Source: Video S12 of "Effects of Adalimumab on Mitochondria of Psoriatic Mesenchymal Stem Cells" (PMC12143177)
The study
The authors isolate mesenchymal stem cells from the skin of psoriatic patients and healthy controls, treat patient cells with adalimumab (an antibody that blocks TNF-alpha), and examine mitochondrial shape and function with and without added stress (H2O2 or LPS).

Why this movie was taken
It is the adalimumab plus LPS condition in a set comparing control, psoriatic and adalimumab-treated psoriatic cells. Patient cells were given 10 µg/mL adalimumab for 72 h beforehand; LPS is used to mimic inflammation (2 h treatment). Single panel, greyscale: epifluorescence of a transfected mitochondria-targeted cherry protein (mito-cherry), 60X, shown as a maximum-intensity z-projection. Printed clock 0 to 136 min; the methods state one image every 2 min, but 35 frames imply about 4 min per frame. Scale bar 10 µm. The exact moment of LPS addition is not stated.

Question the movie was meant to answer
What do the shape and connectivity of the mitochondria look like over time in an adalimumab-treated psoriatic cell exposed to LPS, and do they change?

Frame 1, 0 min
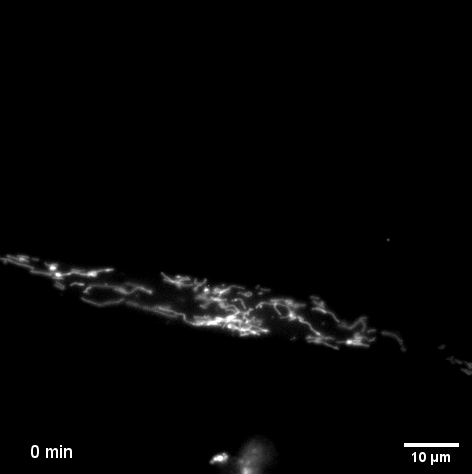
This is one spindle-shaped mesenchymal stem cell from psoriatic skin, with mito-cherry marking its mitochondria; the rest of the cell is unlabelled. Mitochondria normally remodel constantly: mitofusins and OPA1 join them, DRP1 divides them, and motors carry them along microtubules. The balance sets whether they form long tubules that share contents or separate pieces that are more easily isolated and removed. In other cells, LPS acting through TLR4 drives NF-kB signalling, TNF-alpha release and oxidative stress, which can favour fission. Adalimumab neutralises TNF-alpha outside the cell, so the film asks whether a cell pretreated for 72 h keeps its mitochondrial architecture under LPS.

At the start the mitochondria are mostly tubular. Long filaments, several around 10 µm or more, run along the cell axis into its tapering ends, probably following microtubules, while a denser, branched mass fills the middle, probably near the nucleus, whose position is not certain. A loop, some short rods and a few compact bright bodies show that the population is mixed, not one continuous network. In this projection, tubules that cross at different depths can look joined. Because the time of LPS addition is unknown, this may not be an unstressed baseline.

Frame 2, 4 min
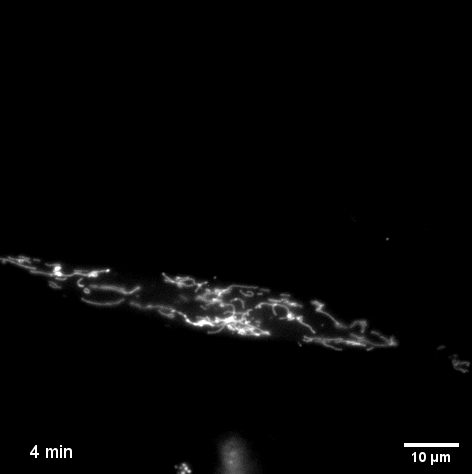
The cell is remodelling its mitochondria within minutes, with apparent separations and joinings side by side and no overall shift toward fragments. In one arm, the loop has opened: its lower tubule is now separated by a gap from the long filament it met before, and a short hooked piece and a tiny ring lie near its outer end. On the other side of the central mass, a filament that reached the neighbouring bundle now stops short of it. DRP1-driven fission could explain these gaps, but so could sliding or retraction of tubules that only overlapped in projection.

Meanwhile the detached tubule toward the opposite tip is no longer isolated; the bundle there now extends to about its former place, consistent with transport and perhaps fusion. A curved tubule also projects from the dense central mass. Small rings can accompany oxidative stress in other cells, but one curled mitochondrion is not evidence of an LPS response, and most filaments stay long.

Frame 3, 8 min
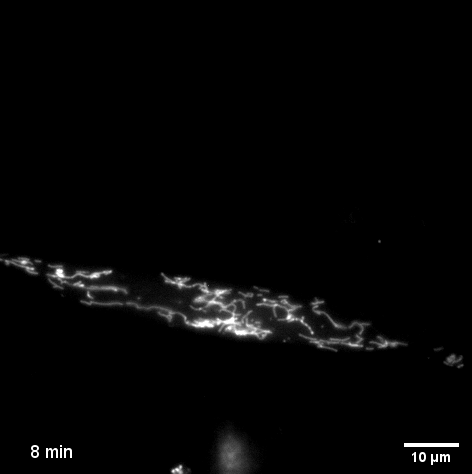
The cell is joining and separating mitochondria at the same time, so connections change quickly while the tubular character persists. In the arm where the loop opened, the lower tubule has closed most of the gap to the long filament it had left; only a narrow dim notch remains, in a nearly continuous line of roughly 20 µm to the central mass. The ends may be touching as a step before mitofusin- and OPA1-driven fusion, or simply aligned. The tiny ring is no longer distinct, and the upper tubule now appears linked to the bundle beside it, so the ring was not the start of lasting damage.

Elsewhere continuity is lost: the long filament along the upper edge of the central region is replaced by a gap and short rods, and the bundle toward the opposite tip has separated, its outer part reaching farther outward. DRP1 fission plus motor transport is plausible. One central filament looks beaded, perhaps from local constrictions, but the cell shows no general fragmentation.

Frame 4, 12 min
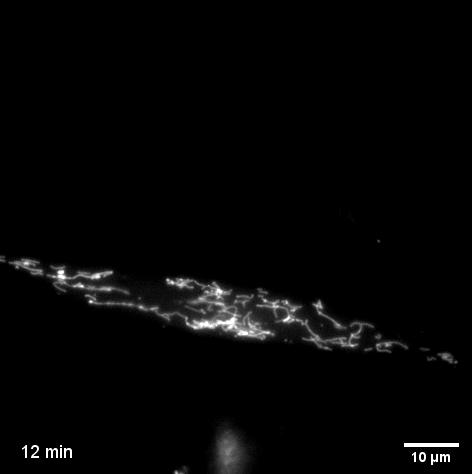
The cell keeps exchanging mitochondrial connections, with apparent breaks and joins close together. Toward the tip that holds the isolated cluster, a filament leaving the persistent central loop, which ended freely at 8 min, now extends to the lower bundle. Transport followed by fusion would explain this, though the two may only overlap in projection. Beside it, the long wavy filament along the upper edge has separated into a straight piece and a curved tubule, as DRP1 fission would produce, although pulling by motors could also expose a weak contact.

Some pieces near this tip now lie a few micrometres closer to the cell centre, probably through transport along microtubules. In the opposite arm, the notch at the lower tubule's junction has filled in, so it now runs unbroken to the central mass, as fusion would produce; it looks beaded along its length, and a short piece now lies by its outer end. One pointed end of the central network has become rounder and more compact, perhaps by retraction. Long tubules persist, so these are local changes rather than general fragmentation.

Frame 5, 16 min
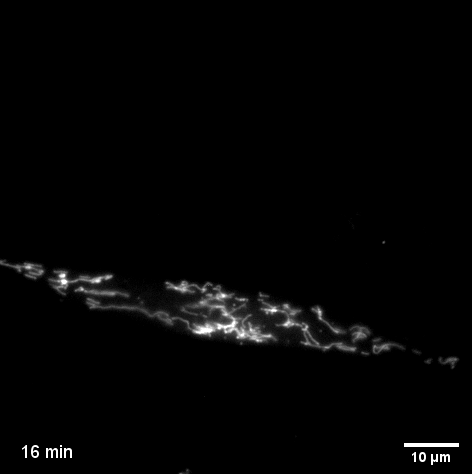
The cell is still trading mitochondrial connections, and now bends some tubules as well. Toward the tip with the isolated cluster, the curved tubule has curled into a compact nest with a gap between it and the lower bundle. Fission or a pulled-apart contact could have released it, and loss of tension along its microtubule track may have let it coil. Next to it, the link from the persistent central loop to that bundle now appears as two nearly parallel strands. A second tubule probably slid alongside, or a folded one opened out, since mitochondria normally divide across their width rather than lengthwise.

In the opposite arm, the middle filament's outer end no longer reaches the compact bright bodies by the outer bundle, while the long lower tubule still reaches the central mass. The whole field also shifts by about 0.7 µm and dims by about 14% at this frame, probably a stage or focus adjustment, so the loss of a faint link needs care. The bright bodies persist without spreading. Curling is therefore local, with no general fragmentation that would suggest an LPS effect.

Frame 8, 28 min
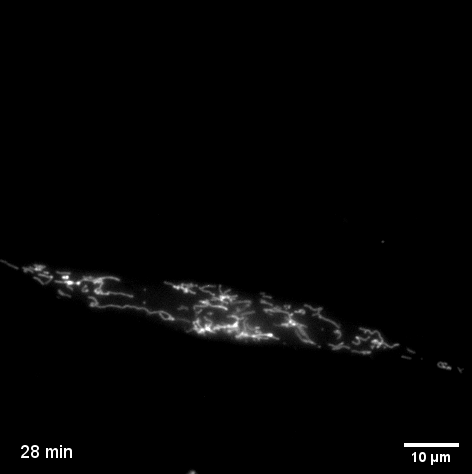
The cell continues to exchange connections, and some now last long enough to look like more than chance contacts. In the arm with the long lower tubule, the middle filament becomes bridged to the upper one by 20 min and stays so through 28 min, which favours mitofusin- and OPA1-driven fusion, although content mixing is not tested. The lower tubule now ends in a small loop, with only a faint strand continuing to the central mass.

In the opposite arm, the paired strands from the central loop lose contact with the lower bundle by 20 min, and the gap persists, consistent with DRP1 fission or retraction. The curled nest opens within 4 min into branched tubules that then meet their neighbours, so the curling was reversible rather than early damage. Tiny curled pieces occupy the far tip, one farther out than before, probably by microtubule transport. Fragments remain concentrated near the tips while longer tubules persist, so no cell-wide fission response is evident.

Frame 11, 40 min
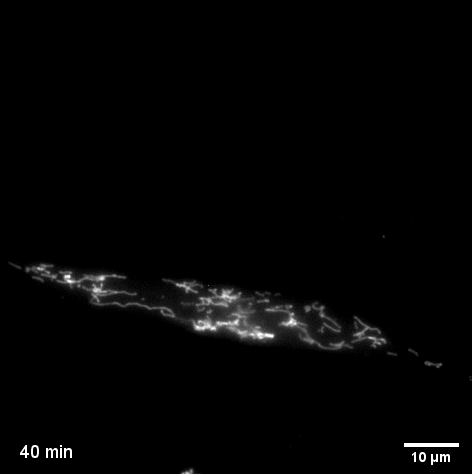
The cell rebuilds one long connection while breaking others, so fusion and fission still appear to operate together. Toward the tip with the isolated pieces, the paired strands from the central loop loosen and stop short of the lower bundle through 36 min, then by 40 min one continuous tubule spans the gap. The separation noted at 20 min was therefore reversible. Transport followed by mitofusin- and OPA1-driven fusion is likely, though end-to-end contact would look the same.

Nearby, the long curved filament loses its upper end by 32 min; a compact ring and a hooked piece remain there at 40 min, consistent with DRP1 fission and local curling. The tubules nearer the tip straighten and form a branched cluster. Beyond them, the curled piece uncoils and moves about 2 µm inward while the outermost one moves outward, which suggests bidirectional microtubule transport.

In the opposite arm, an outer arc also links the upper and middle filaments at 32 min, closing a ring about 3 to 4 µm across, but both links thin from 36 min. By 40 min two stubs on the middle filament stop just short of the upper one, and the middle filament instead touches the outer end of the long lower tubule, which stays intact. The bridge therefore lasted only about 12 to 16 min. Cell-wide fragmentation is still absent.

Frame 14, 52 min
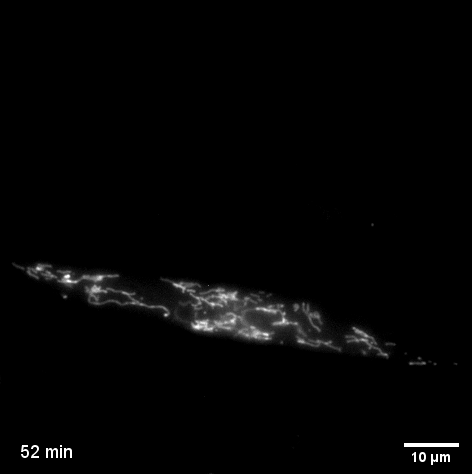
The cell is still reshaping its mitochondria in both directions, but several contacts now prove temporary. Toward the tip with the small pieces, the rebuilt tubule from the central loop stays joined to the lower bundle at 44 min, while that bundle reaches the branched cluster beyond. By 48 min a gap separates bundle and cluster and persists, and the link to the loop has thinned. The brief meeting could be contact without fusion, or fusion soon undone by DRP1. The cluster draws into more parallel strands. Beyond it, the largest tip piece moves about 3 µm inward between 40 and 52 min and leaves small dots on its outer side, suggesting inward microtubule transport with some local division.

In the opposite arm, the lower tubule's inner terminal loop opens into a hook. Its outer end stays in contact with the middle filament, and by 52 min that filament also descends to meet it farther in, so the two now enclose a closed loop. The stubs on the middle filament still stop short of the upper one, so that earlier connection, if fused, was not permanent. Faint curved strands outline an oval space in the centre, whose identity is uncertain. Long tubules remain, so pieces at the tip do not indicate a cell-wide LPS response.

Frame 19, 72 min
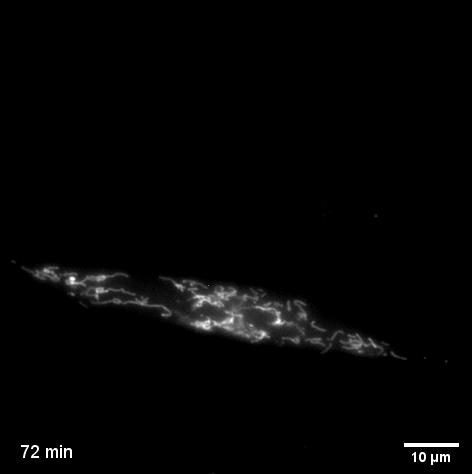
The cell shifts one arm toward shorter mitochondria while the opposite arm keeps its long ones. In the arm with the small tip pieces, the lower bundle is still an elongated tubule of about 8 µm at 52 to 60 min. It separates at 64 min and is replaced by rods of roughly 2 to 4 µm, which remain apart at 72 min. Persistent gaps favour DRP1 fission, although motors may have pulled apart weak contacts.

Beyond them, the branched cluster spreads toward these rods, then curls into a tangle. The largest tip piece, a rod of about 4 µm at 56 min, slides inward, and at 68 min one long filament joins it to the cluster; by 72 min only a separate rod and two distant dots remain there, so that link was brief.

In the opposite arm, the inner contact between the middle filament and the lower tubule holds from 52 to 68 min, long enough to favour fusion, but by 72 min the middle filament ends freely again. The lower tubule keeps about 14 µm of continuous length and its inner hook. Fragmentation is therefore stronger locally than before but not cell-wide. An LPS effect is possible but cannot be isolated in one cell.

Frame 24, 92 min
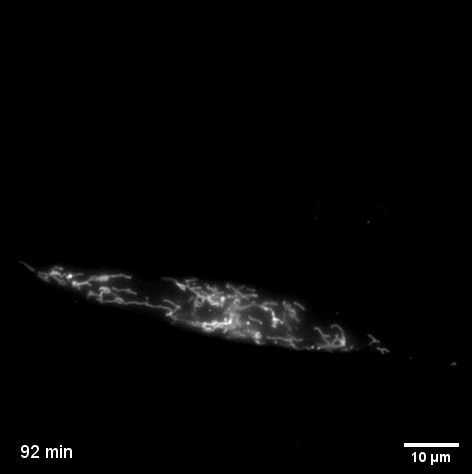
The cell partly reverses the shortening seen at 72 min, so that shift was not a one-way move toward fragments. In the arm with the small tip pieces, the tangle opens by 80 min into a long bent tubule. The separate rods inward of it line up, and by 88 min one filament runs into the cluster; by 92 min two rods appear to have become one tubule of about 6 µm. Mitofusin- and OPA1-driven fusion is likely, though end-to-end contact would look alike. The filament's link to the cluster is lost again by 92 min, with dots nearby. The cluster also moves inward, leaving a clear gap to the tip pieces, which fits motor-driven retraction plus fission.

In the opposite arm, the lower tubule's outer end stays against its bundle, and from 84 min its inner end forks and by 92 min meets the central mass again. The middle filament breaks from the body at its outer end by 76 min, and the compact bright body splits into slimmer, dimmer pieces, so it was not fixed damage. Cell-wide fragmentation remains absent.

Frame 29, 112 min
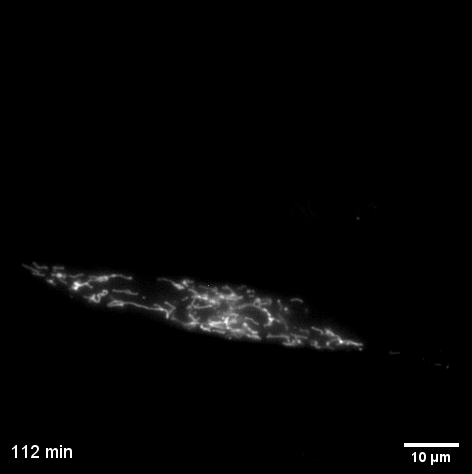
The cell briefly extends its mitochondria back toward one tip and then draws them in, while shortening its best-preserved tubule in the other arm, so exchange continues without a net move to fragments. In the arm with small tip pieces, the cluster contracts by 96 min, then by 100 min tubules up to roughly 8 µm fill the gap to the tip pieces. They lie side by side at 104 min and gather into a branched cluster by 112 min, whose outer end lies about 5 µm short of where the tip pieces stood at 92 min. Outward then inward microtubule transport fits this, with fusion likely but hard to separate from overlap; faint rods and dots remain isolated beyond.

In the opposite arm, the long lower tubule loses its bundle link between 100 and 104 min and stays detached at about 11 µm, with a folded outer end, consistent with DRP1 fission or retraction. Several rods join the lone one at that tip, and a compact bright body re-forms by 104 min, perhaps by curling or crowding. The central arched tubule persists, arguing against general collapse under LPS.

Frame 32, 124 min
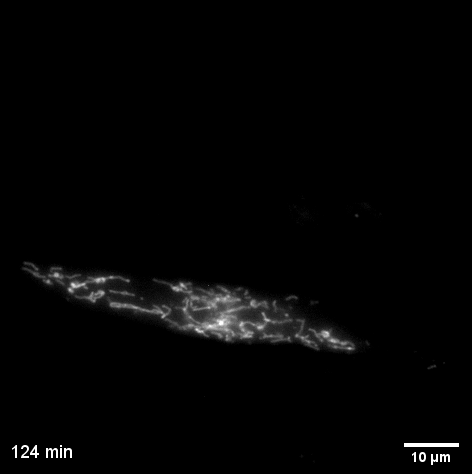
The cell dismantles its central arched tubule but reuses part of it in a new connection, so opening the arch does not mean collapse. The arch holds through 116 min, then by 120 min a gap separates its inner limb from its outer node. This fits DRP1 fission or a contact pulled apart. The node now carries a branch reaching toward the tip with small pieces, and by 124 min a curved tubule also links it to the lower central mass. An angled tubule rising from the bundle beyond stops just short of that branch, so fusion there is not shown.

At that tip, a filament reaches outward at 120 min and withdraws by 124 min. What is probably the same lone rod shifts about 5 µm inward after 116 min, consistent with microtubule transport.

In the opposite arm, the lower tubule stays long but detached from the outer bundle, where a strand now joins the bright body to the curled piece. The new bright central focus may be crowding in projection. Tubules still dominate, without cell-wide fragmentation.

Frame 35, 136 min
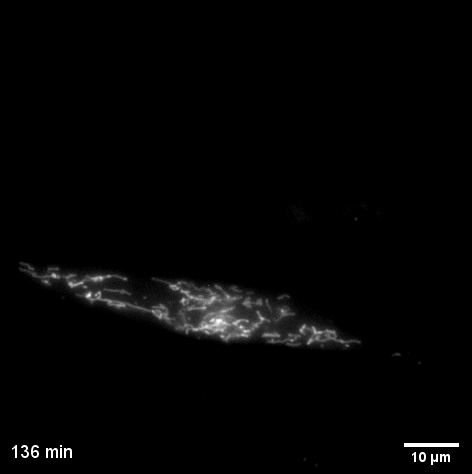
The cell keeps cutting and rebuilding mitochondria to the last frame, ending mixed but still substantially tubular. The central node's outward branch bends by 128 min, is separated from the node by 132 min, and by 136 min gathers with a curved piece into a small branched cluster. DRP1 fission followed by transport and perhaps fusion fits that order.

Toward the tip with small pieces, the angled tubule is lost by 128 min. The tip cluster opens into a mesh that meets the lower bundle at 132 min, then separates by 136 min, leaving rods of about 3 to 5 µm. The far-tip fragment slides inward and splits by 132 min; its leading piece probably ends about 6 µm nearer the centre, likely by microtubule transport. The central mitochondria also shift about 1 µm toward the opposite arm while that arm's tip hardly moves, so the cell body or its network is being drawn that way. There, the long lower tubule meets the outer bundle again only at 136 min, so fusion is unconfirmed.

Across the film, local shortening repeatedly reverses without cell-wide fragmentation. This is compatible with adalimumab preserving mitochondrial dynamics under LPS, but one cell cannot show protection.

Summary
Mitochondria in this psoriatic mesenchymal stem cell form a mixed population of tubules and short pieces, probably kept in balance by mitofusin/OPA1 fusion, DRP1 fission and microtubule transport. At 0 min long tubules ran along the cell axis around a dense branched centre. Connections changed between 4-min frames: one arm's loop opened at 4 min and its lower tubule was continuous again by 12 min. Most links there were temporary: a bridge between two filaments lasted from 20 to about 32 min, and another contact from 52 to 68 min. In the opposite arm, a link from the central loop broke by 20 min and was replaced by one continuous tubule at 40 min, then thinned. That arm shortened to rods of about 2 to 4 µm at 64 to 72 min and partly lengthened again by 88 to 100 min. The long lower tubule persisted while its end contacts changed. The central arch opened by 120 min, and part of it was reused. At 136 min tubules remained alongside rods and small clusters. Since crossings in projection resemble joins, individual fusion events are inferred.

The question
The mitochondria are mostly tubular at the start and mixed but still substantially tubular at the end, and their connectivity changes throughout. By 92 and 136 min the arm with small tip pieces holds shorter, more clustered mitochondria, while the other keeps a long tubule. Traced free ends rise slightly, from about 0.29 per µm in the first half hour to 0.33 by mid-film, then stay flat, so the cell never fragments as a whole. In macrophages, LPS-induced fission is already detectable at 2 h (PMC12539210), so the film could have caught an early response, though stem cells may differ. The study's LPS films of an untreated patient cell and a healthy cell also keep remodelling and still show long tubules at 132 to 136 min; free ends go from 0.27 to 0.34 and from 0.34 to 0.36. The movie answers the descriptive question partly: shape is clear, true continuity is not. With one cell per condition and unknown LPS timing, it cannot show that adalimumab protects.

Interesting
First, the mitochondria withdraw from both ends. Those at the tip of the long-tubule arm move about 3 µm inward by 96 min, and in the other arm the main population's outer end moves about 8 µm inward by 136 min, leaving tiny pieces beyond. The two ends move in opposite directions, so stage drift cannot explain it. The cell may be retracting, or inward transport may dominate; a membrane label and microtubule tracking would separate these.

Second, diffuse signal between the central mitochondria rises by roughly 50% or more by about 90 min and then levels off, while the brightest mitochondria fade and total signal stays nearly constant after 16 min. The two companion LPS films show little such rise. It could be out-of-focus light from a thickening cell, or mito-cherry left in the cytosol if import fell. Confidence is moderate for the rise, low for cause; a membrane-potential dye plus a cytosolic volume marker in optical sections would test this.

Third, the arms differ: one keeps a long tubule while the other repeatedly breaks and re-forms its connections. Cell polarity or local DRP1 recruitment could explain this. Confidence is moderate for the difference, low for cause; image tagged DRP1 with a polarity marker across many cells.

